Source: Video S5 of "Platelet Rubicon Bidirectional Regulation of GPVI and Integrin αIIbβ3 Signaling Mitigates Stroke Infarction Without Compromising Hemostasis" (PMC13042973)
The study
The authors delete Rubicon, a protein known as a regulator of autophagy, in the megakaryocytes and platelets of mice (Rubcn f/f PF4-Cre+), and test what this does to platelet activation, bleeding, thrombosis and stroke.

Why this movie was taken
It is the high-shear part of an in vitro flow assay that was also run at low shear (300 s-1). Freshly drawn, heparin-anticoagulated whole blood is labelled with the fluorescent dye mepacrine, which is used here to make platelets visible (bright on dark), and perfused for 5 min at 3000 s-1 through microfluidic channels coated with fibrillar collagen. Images come from an inverted fluorescence microscope with a 20x objective. Two horizontal channels are seen in one field: upper, blood from a control (WT) mouse; lower, blood from a Rubcn f/f PF4-Cre+ mouse. The first and last frames show no clock or scale bar; the frame interval and the flow direction are not stated.

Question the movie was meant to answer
How do platelets attach and accumulate on collagen over time at high shear, and does this differ between blood with and without platelet Rubicon?

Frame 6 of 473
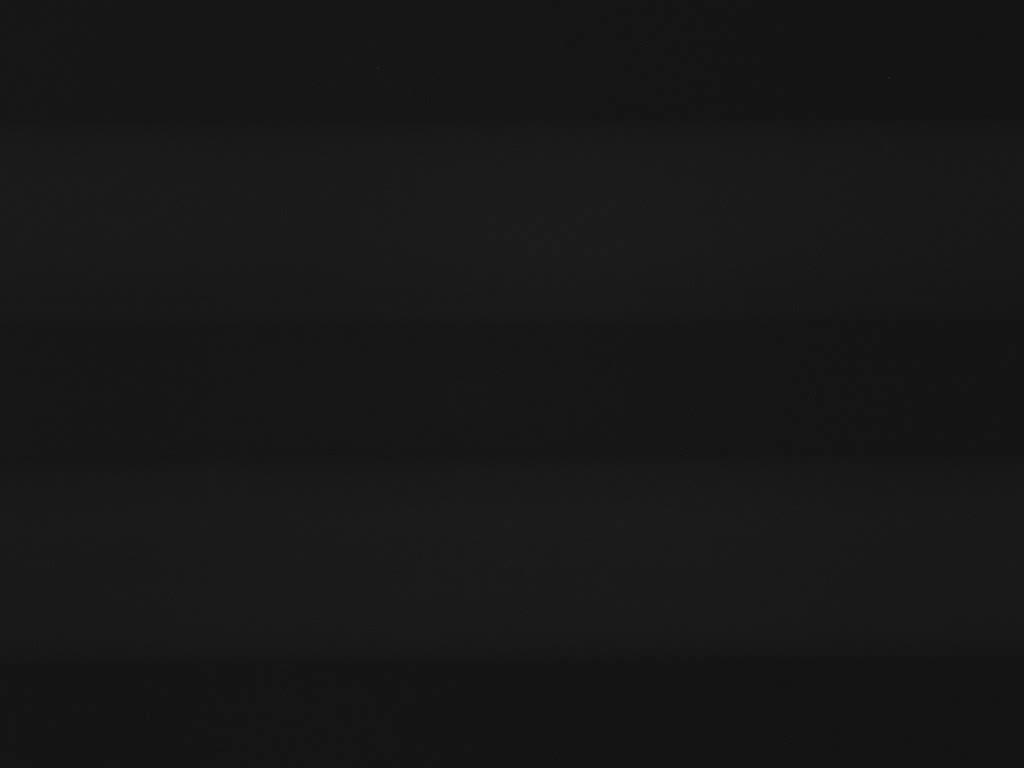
Two collagen-coated channels stand in for injured vessel walls: the upper receives control blood, the lower blood whose platelets lack Rubicon. From other work, at 3000 s-1 platelets move too fast to bind collagen efficiently by themselves. Plasma von Willebrand factor settles on the fibres, unfolds under shear and catches platelets through GPIb. The slowed platelets then engage collagen through GPVI and integrin α2β1; GPVI signalling raises calcium, empties granules and activates integrin αIIbβ3. Released ADP and thromboxane recruit further platelets, which αIIbβ3 links into aggregates through fibrinogen and von Willebrand factor. Heparin restrains thrombin, so growth should depend mainly on adhesion and these platelet signals rather than on fibrin. Mepacrine concentrates in platelet dense granules, although it also enters leukocytes. The experiment asks whether losing Rubicon changes capture, aggregate growth or stability.

Dye-labelled blood is probably just entering both channels. Within the last frame interval a weak, even glow rises in the two lanes together and by similar amounts, while the material between them does not brighten, so this is fluid in the channels rather than a change of illumination. Neither collagen surface yet carries resolvable platelets or aggregates. Both surfaces therefore start bare and meet blood at the same moment, with no genotype difference yet.

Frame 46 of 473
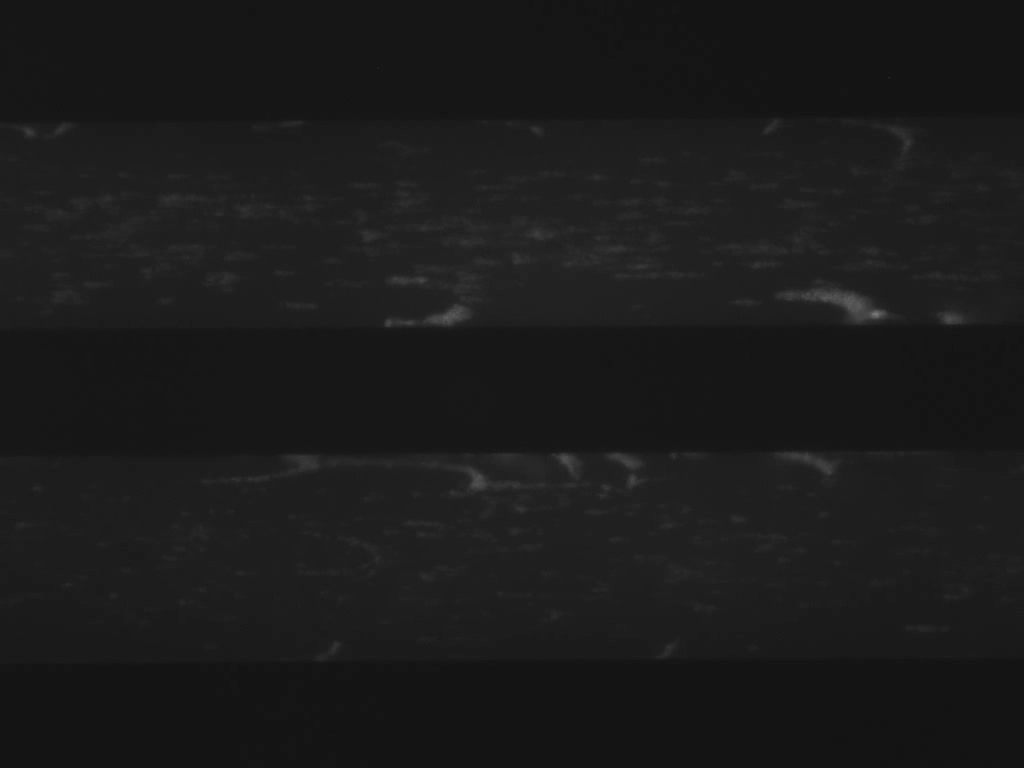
Platelets have now arrived and begun depositing on both collagen surfaces. Mepacrine-bright spots and short streaks lie along the channel axis, scattered over floors that were bare before. Free platelets at 3000 s-1 should blur into much longer trails or vanish, so these are probably tethered platelets, slow translocators or small clusters strung along flow-aligned fibres; one frame cannot show which are firmly held. This fits the von Willebrand factor–GPIb capture step, with GPVI signalling probably just starting.

Control platelets cover their surface more densely and brightly, especially mid-channel; Rubicon-deficient deposits have gathered only about 60% as much signal above the glow of the blood. Weaker capture or early activation could explain this. Later blood arrival is unlikely, because labelled blood entered both channels together, but a lower platelet count, weaker dye loading or uneven collagen would look the same.

The brightest masses in both channels are curved strands at the side walls, probably platelets gathered on collagen bundles caught there, where local flow is disturbed. They are poor guides to genotype.

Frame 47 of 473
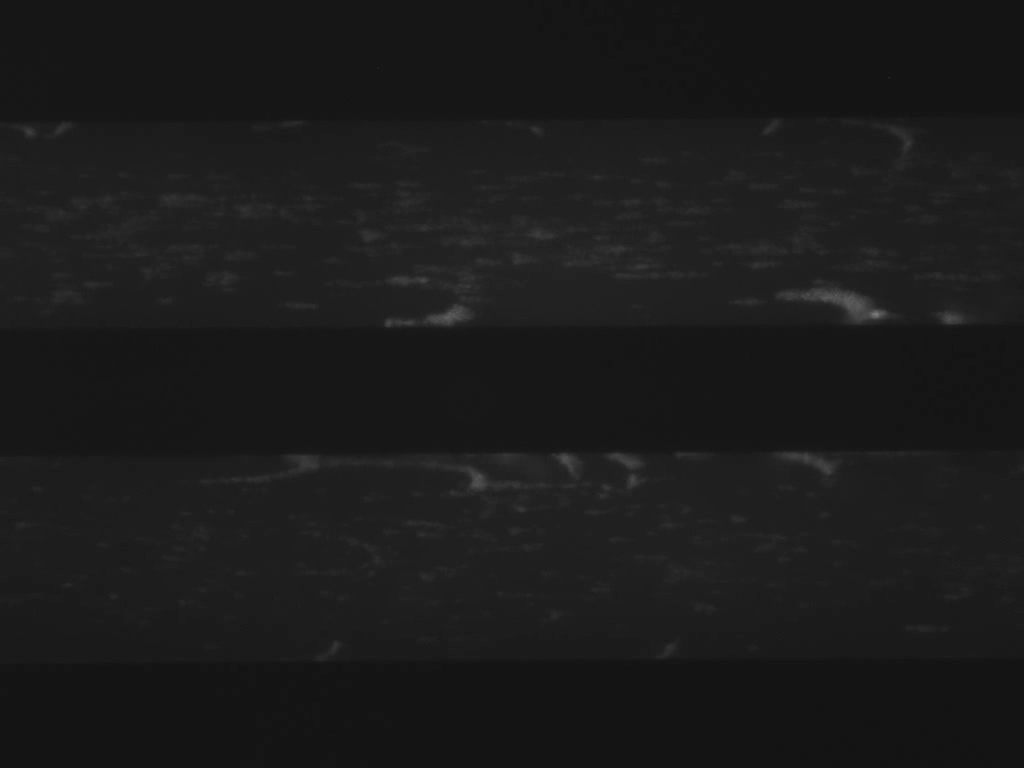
The platelets already on collagen hold their places in both channels, with no clear net growth or loss over this single step. The same mepacrine-bright spots and short streaks recur at the same sites in control and Rubicon-deficient blood, which answers part of the earlier uncertainty: most are stationary deposits rather than cells passing in the flow. GPIb bonds to von Willebrand factor break and re-form quickly, so staying put under this drag probably means that integrin α2β1 or αIIbβ3 is already securing many platelets. Very slow translocation, or neighbouring video frames that are nearly duplicates, could look the same, because the frame interval is unknown.

Rubicon-deficient platelets that have attached therefore hold as well as control ones over this brief step. Their surface remains more sparsely and faintly covered, so the present difference lies in how much has accumulated, not in visible detachment; its cause remains open.

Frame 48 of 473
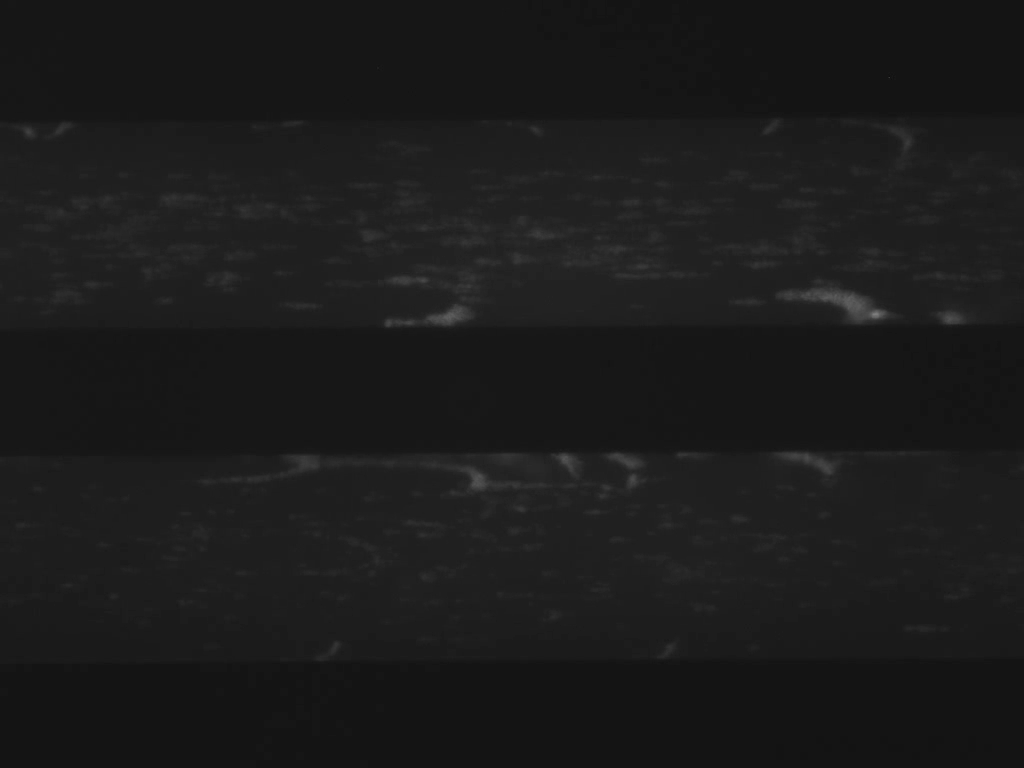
Platelet deposits on both collagen surfaces did not visibly change over this step. The same mepacrine-bright spots, short rows and side-wall masses stay at the same sites in control and Rubicon-deficient blood, with no clear new arrival or loss. Because the streaks keep both their place and their shape, they are unlikely to be motion trails. They are more probably platelets lined up along collagen fibres, or gathered in the lee of platelets already attached.

Growth is therefore slow compared with one frame interval, as expected if aggregates build by many separate captures, each followed by activation. Control platelets still cover their surface more densely, and the gap between genotypes has not visibly widened or narrowed. My earlier statement that Rubicon-deficient platelets hold "as well as" control ones was too strong: such short steps show only that neither visibly detaches, and they cannot compare bond strength or confirm integrin engagement.

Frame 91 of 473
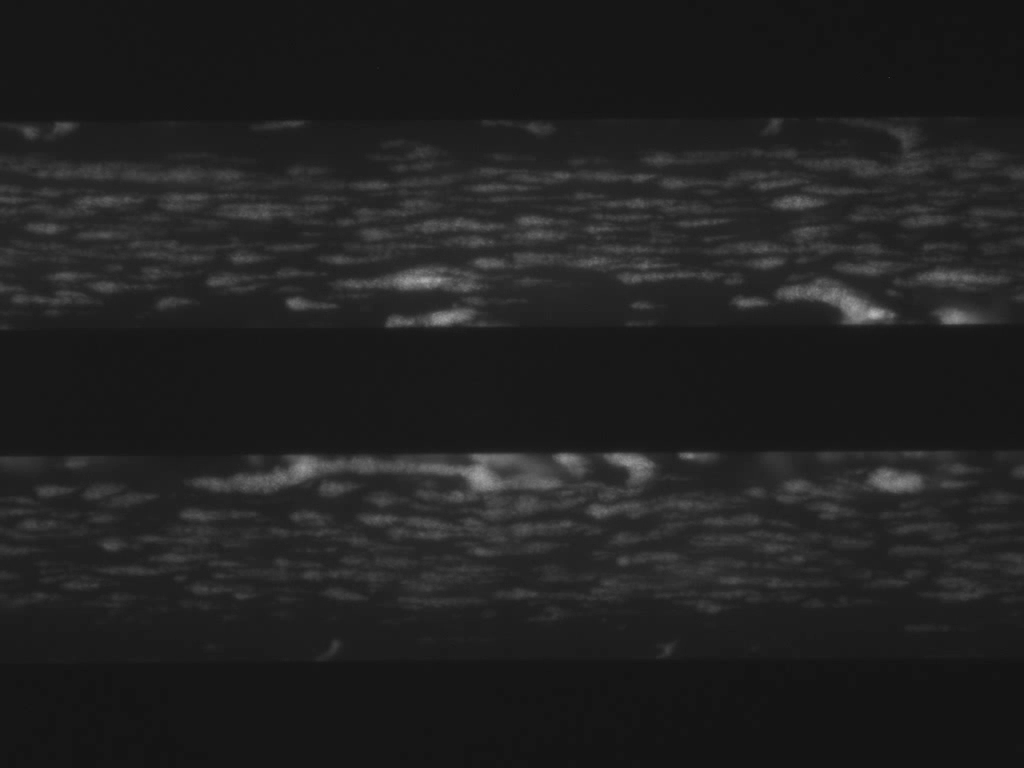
Both platelet populations have moved from scattered attachment to aggregate growth. Many early deposits thicken, lengthen along the flow axis and partly merge as new ones fill the gaps, so attached platelets are probably recruiting others through ADP, thromboxane and αIIbβ3 bridges. Rising mepacrine signal mainly suggests more platelets per site; it does not report granule release, which could even lower it.

Control aggregates remain somewhat more extensive, but Rubicon-deficient platelets have advanced greatly and now carry nearly nine-tenths of the control signal, gaining at least as fast as control. Capture and early growth therefore work without Rubicon. Because blood reached both channels together, the lag probably lies in the first captures or in how quickly growth took off, unless platelet count, dye loading or coating differed. A strip beside one wall of the Rubicon-deficient channel stays nearly bare, and smaller gaps persist in control, probably reflecting patchy collagen or local flow.

Early on, a side-wall strand in the Rubicon-deficient channel gave way to a rounded mass nearby that then stayed put, perhaps a loosened, re-lodged collagen bundle carrying platelets. This single event does not show weaker aggregate stability.

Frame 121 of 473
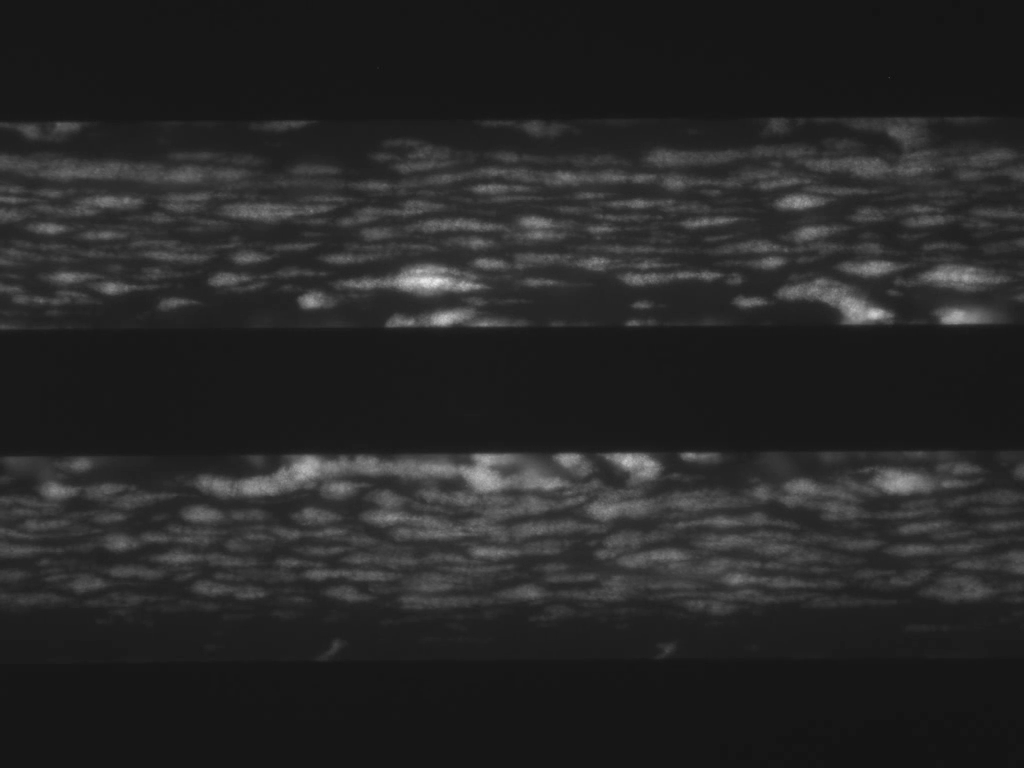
Existing aggregates on both surfaces are now growing mainly in place. Mepacrine signal rises steadily at sites already occupied, and Rubicon-deficient deposits widen into closely packed, blunt islands. This fits continuing capture onto activated platelets, probably driven by ADP, thromboxane and αIIbβ3, rather than new collagen contacts. Control aggregates also brighten, notably the large one near the lower wall, while the gaps between them persist. Incoming platelets therefore seem to favour existing aggregates.

Rubicon-deficient platelets have largely caught up across the covered part of their channel. This weakens the idea of a sustained accumulation defect and favours a delayed start, though one channel pair cannot settle it. Their wall-side strip stays nearly bare, so whole-channel coverage would understate their local growth.

One small control aggregate near the wall quickly became rounder, then crept slightly along the axis as its tail shortened. A small clump may have docked on it, or it compacted under drag. No substantial aggregate detaches in either channel, so stability shows no visible genotype difference.

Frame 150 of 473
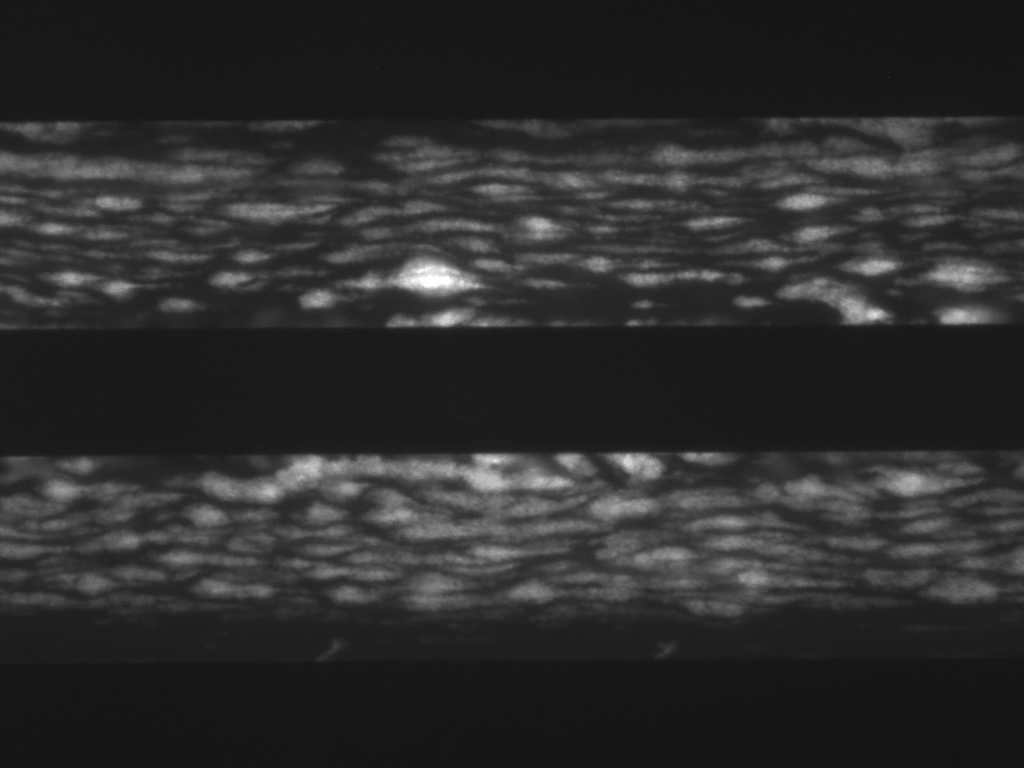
Platelets keep accumulating on existing aggregates, which now fuse sideways and probably also thicken into the flow. In the Rubicon-deficient channel, neighbouring rows broaden and merge into blunt islands separated by narrow, winding gaps. Control growth is less even: the large aggregate near the lower wall becomes steadily brighter and broader, while many slender mid-channel deposits change little and nearby collagen gaps stay open. Rising mepacrine signal fits added platelet layers, probably held by αIIbβ3 bridges. Tall aggregates probably also capture better because they project into faster flow, where local shear helps von Willebrand factor unfold.

Within its covered zone, Rubicon-deficient blood now matches or exceeds control in packing. This further supports a delayed start over a lasting growth defect, although dye loading, platelet count or collagen coating could contribute. The wall-side strip remains almost bare, so a lack of usable collagen there is likely. No substantial aggregate detaches in either channel, leaving no visible stability difference.

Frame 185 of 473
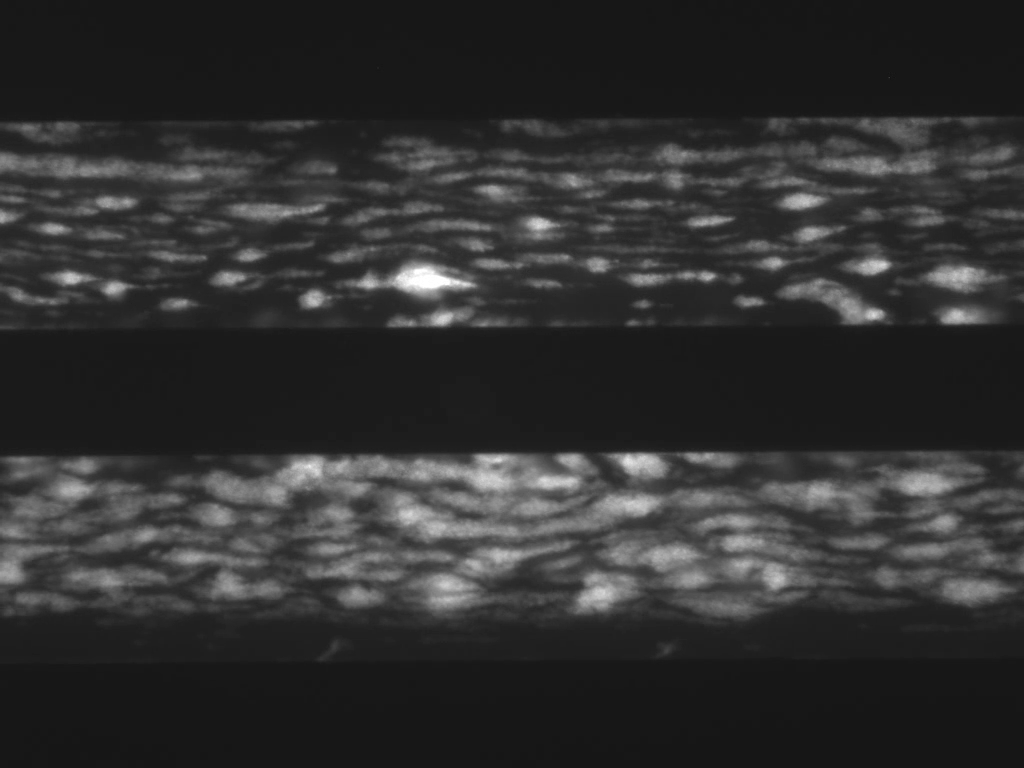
The two surfaces are now diverging because control accumulation stops while Rubicon-deficient aggregates keep growing. Control mepacrine signal climbs until about frame 156, then turns and falls slightly, with almost no new deposits. From that moment most control aggregates draw back upstream, dimming at their downstream edges as gaps open, and the large one shrinks by about 15% from a broad mound to a bright spindle with a downstream tail. So sudden and channel-wide a reversal suggests that control flow has fallen: drag relaxes and stretched aggregates recoil, while actomyosin contraction through αIIbβ3 tightens them. In other work, arresting flow sped clot contraction five- to six-fold, and elastic recoil may add to it [PMC7596481]. Because contraction can also pull against continuing flow, reduced flow is probable rather than shown.

Rubicon-deficient deposits brighten and widen further, so their covered zone is now clearly more densely packed than control. Near the bare strip, one aggregate rounds up and brightens, then slides downstream, leaving a darker gap before lodging again within view. Its adhesion to collagen probably failed while its platelets stayed bound to one another. One sliding aggregate does not establish a Rubicon-dependent defect, particularly if only this channel still carries full drag.

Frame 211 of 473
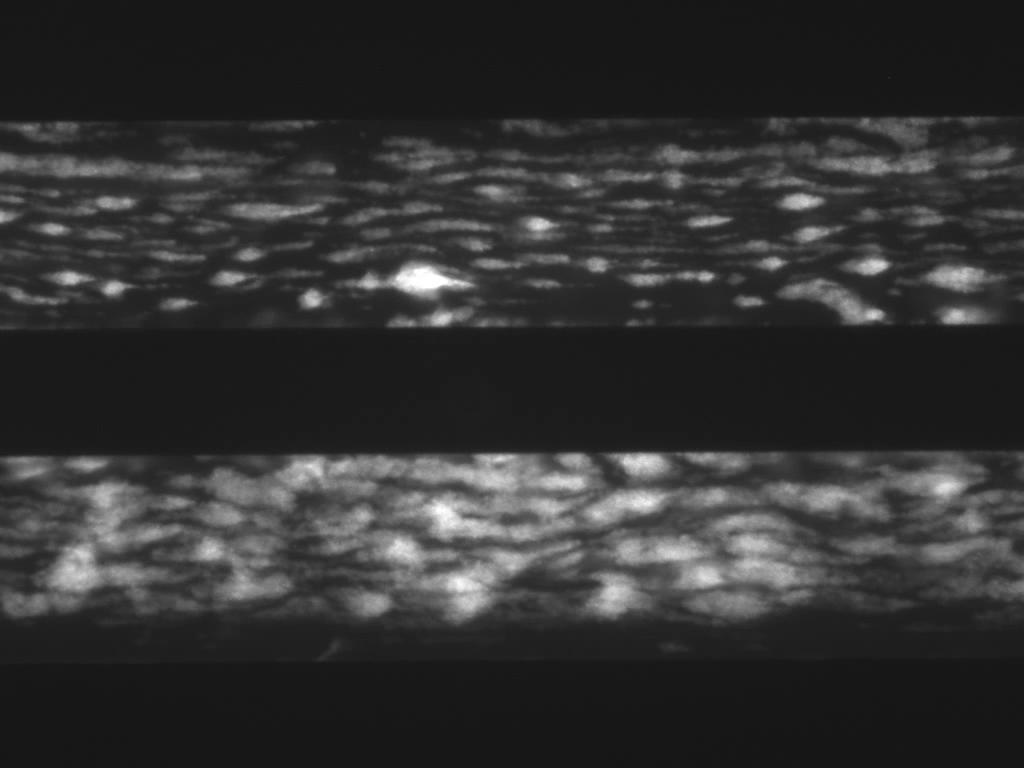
Rubicon-deficient aggregates are still growing and rearranging under drag, while control deposits have almost stopped changing. Near the upstream end, a bright clump enters and creeps downstream over about ten frames. An oblique strand of platelets then appears, linking the clump to neighbouring rows, and afterwards shortens, blurs and merges with them. A clump shed upstream probably lodged on activated platelets and became bound through αIIbβ3, or a platelet-coated collagen fibre was caught. Several aggregates beside the bare strip also shift downstream; one near the downstream end slides to the edge of the view and is gone, and a smaller neighbour disappears soon after, leaving a darker area. Loss now accompanies growth, perhaps because taller aggregates bear more drag; reduced Rubicon-dependent anchoring is possible but unproven.

Control spindles draw back upstream a little further, with neither new capture nor shedding. Faint short streaks, probably single cells moving slowly enough to be seen, now show in the control gaps; at 3000 s-1 they should be too fast. This strengthens the view that control flow has fallen, so the quiet control surface says little about stability under high shear.

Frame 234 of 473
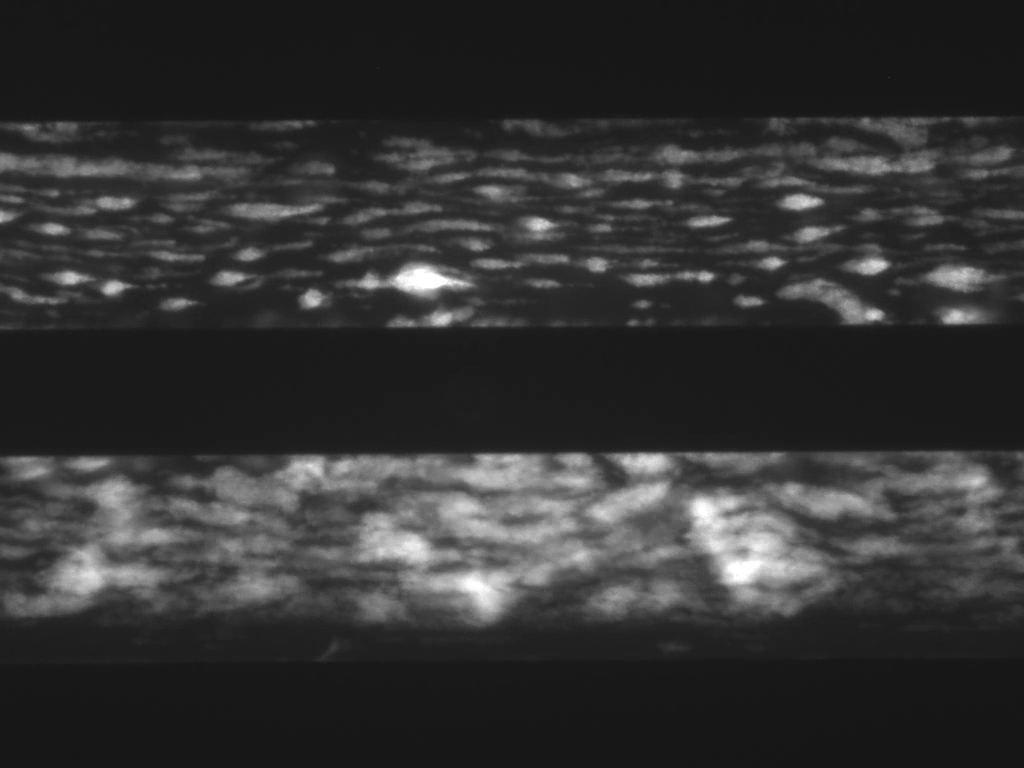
Rubicon-deficient aggregates now fail as a connected sheet. Near the bare strip, one site first brightens and the rows just upstream thin. Then, within about four frames, a block of neighbouring rows tears from its upstream neighbours, shifts downstream and jams into a dense wedge with a sharp, oblique upstream edge. The wedge then holds its place, so this is mostly relocation rather than embolisation. Its platelets move together, which suggests that αIIbβ3 bridges between them outlasted their anchorage. The vacated area stays dimly mepacrine-positive, unlike the bare strip, so a thin basal layer probably remains on collagen and the break may have run between platelet layers; out-of-focus light could mimic this.

Late in the interval, upstream rows blur and merge, and one aggregate edges downstream, probably through further loosening or thickening out of focus.

Control spindles remain almost unchanged, but this is not a fair comparison. The Rubicon-deficient deposits now hold about twice the control signal and so bear more drag, while control flow has probably fallen. Weaker Rubicon-dependent cohesion is therefore not established.

